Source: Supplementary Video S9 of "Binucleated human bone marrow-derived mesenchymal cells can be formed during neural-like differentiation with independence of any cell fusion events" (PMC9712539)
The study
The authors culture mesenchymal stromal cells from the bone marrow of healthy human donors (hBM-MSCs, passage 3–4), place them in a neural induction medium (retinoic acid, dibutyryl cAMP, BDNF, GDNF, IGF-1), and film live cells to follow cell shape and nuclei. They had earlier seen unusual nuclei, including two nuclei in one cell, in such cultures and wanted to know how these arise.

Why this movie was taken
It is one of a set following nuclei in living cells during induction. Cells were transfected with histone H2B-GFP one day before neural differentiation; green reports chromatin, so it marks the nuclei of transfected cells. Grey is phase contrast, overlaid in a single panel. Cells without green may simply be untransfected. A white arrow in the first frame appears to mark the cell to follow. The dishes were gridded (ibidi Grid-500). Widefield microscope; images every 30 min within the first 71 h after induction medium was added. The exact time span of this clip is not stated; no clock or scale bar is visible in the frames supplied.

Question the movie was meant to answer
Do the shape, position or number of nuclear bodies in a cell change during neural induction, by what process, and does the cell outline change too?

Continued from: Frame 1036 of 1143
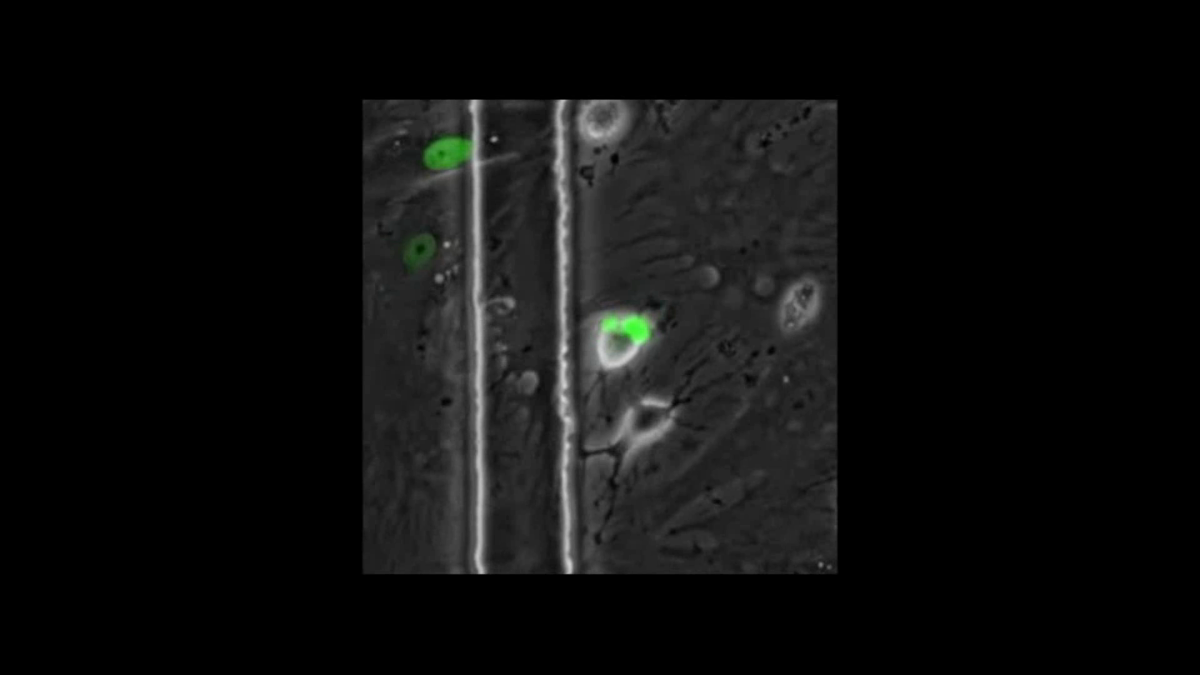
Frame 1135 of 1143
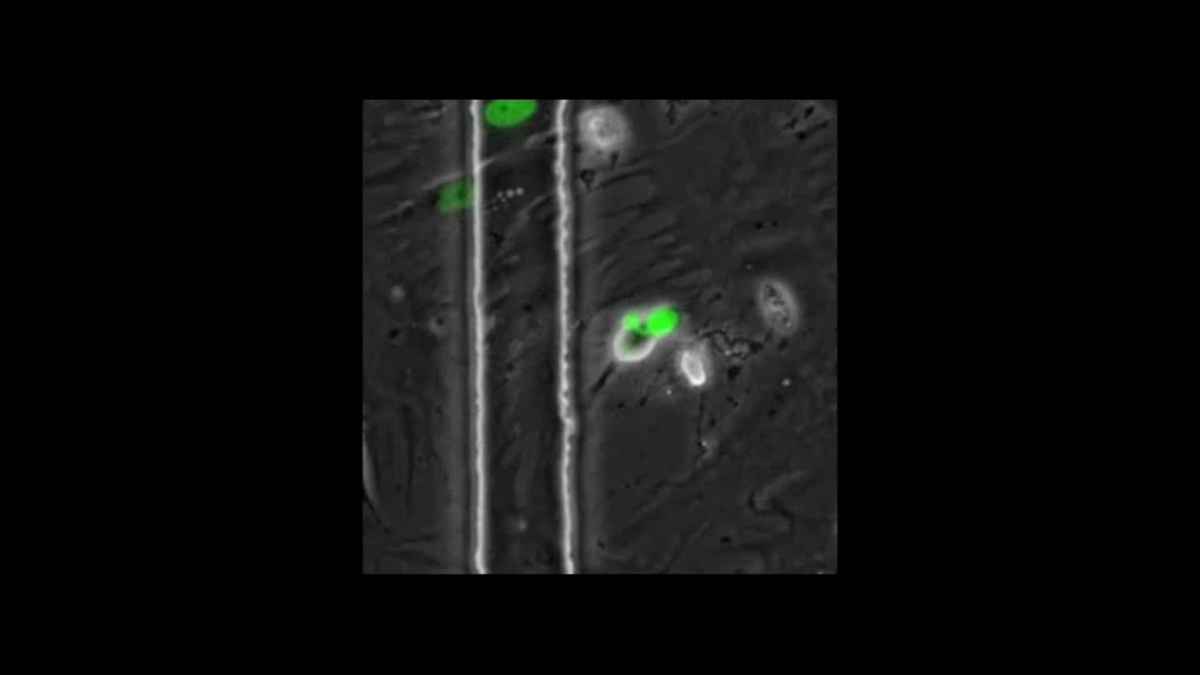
The arrowed cell keeps two unequal chromatin lobes beside its cell centre without visible mitosis. The lobes do not pull further apart: they close in until they abut for most of the interval, and only at its end part again, showing a faint, bent bridge. The spacing is thus reversible rather than a steady progress to separation, though glare and overlap hide the true width of the join. The cell draws out a tapered tail toward the ridge and ends slightly further from it, larger lobe still leading.

The unlabelled branched cell below first holds its spindle shape, extending and dropping fine arms at its upper end, then becomes a triangle. Its margin next turns ragged and beaded as the body darkens and thins, suggesting blebbing during abrupt flattening. By the end, a small, very bright body lies closer to the arrowed cell, with branched strands nearby. The same cell probably collapsed, leaving residual processes; contractile recoil or early death could explain this, though a newly arrived cell is possible.

The two spread labelled cells migrate as single-nucleus cells: the brighter nucleus crosses the ridge, and the dimmer one, which regains signal on the way, later reaches it. In the latter cell, the granular centre swings ahead and crosses first, consistent with microtubule-based repolarisation before nuclear movement.

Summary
Spread stromal cells are normally held flat by adhesions and actin tension, which also flatten and anchor the nucleus. Times are frame numbers; the clip holds 138 distinct images, so at 30 min each it spans about 68.5 h. The arrowed cell was already retracting at frame 1, and most of its visible neighbours had contracted by frame 277 (about 16.5 h), probably as tension and adhesion fell. Rounding was often reversible: the left-margin cell respread by 277–352, rounded again by 511, and respread by 886 (about 53 h). Others were lost, including the brightest labelled cell by 751, so death or detachment also occurred. Neuron-like processes formed by retraction (577) and by outgrowth (703, 1036), but did not last. In rounded cells, H2B-GFP nuclei orbited, notched and pushed out short-lived protrusions (211). The arrowed cell's nucleus became two-lobed from about frame 394 (23.5 h) and remained so to the end; late on, the cell left the ridge with its larger lobe leading (1036).

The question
Partly answered. Nuclear shape and position clearly change as cell outlines contract and respread (277, 352, 577, 727, 886). In the arrowed cell, one chromatin body (1, 277) becomes two unequal lobes (394–1135) with no visible chromosome condensation, segregation, cytokinesis or cell fusion. Reshaping and constriction of a single interphase nucleus therefore fits best. The lobes drew furthest apart, on a thin bridge, before 1036, then abutted again (1135). The chromatin looks continuous in every image, but glare and overlap mean that neither two separate nuclei nor an open connection is proven. Only one cell keeps the lobed state, a fast event could fall between images, and without an uninduced control the movie cannot show that induction causes it.

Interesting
1. Nuclei orbit in rounded cells. The left-margin nucleus reverses during 511–577, then makes about four turns at roughly 3 h each until 751; the arrowed one makes about one turn (577–751), stops, and turns over in place by 820. Motors, cortical flow or rolling could drive this. A later study (PMC10848534) and a companion movie (Supplementary Video S16) show nuclei turning while the cell's processes stay put, which favours movement inside the cell. Direction is moderately sure, because images are sparse. Minute-scale imaging with membrane and actin markers, plus blebbistatin or dynein inhibition, would test it.

2. The left-margin nucleus regains a smooth oval on respreading (886), though at about 60% of its starting area. Respreading may not undo lobes: in Supplementary Video S16 a lobed nucleus stays lobed for hours in a cell that has spread again. Adhesion may thus rescue simple deformation, while constriction leaves a lasting change, perhaps in the lamina. This rests on very few cells. Forced respreading of lobed cells with lamin imaging would test it.

3. Nuclear hollows face the granular cell centre, which later crosses the ridge ahead of its nucleus (1135). The centrosome and organelles may indent and guide the nucleus; this is a guess. Live centrosome and Golgi markers, with centrosome ablation or LINC disruption, would test it.

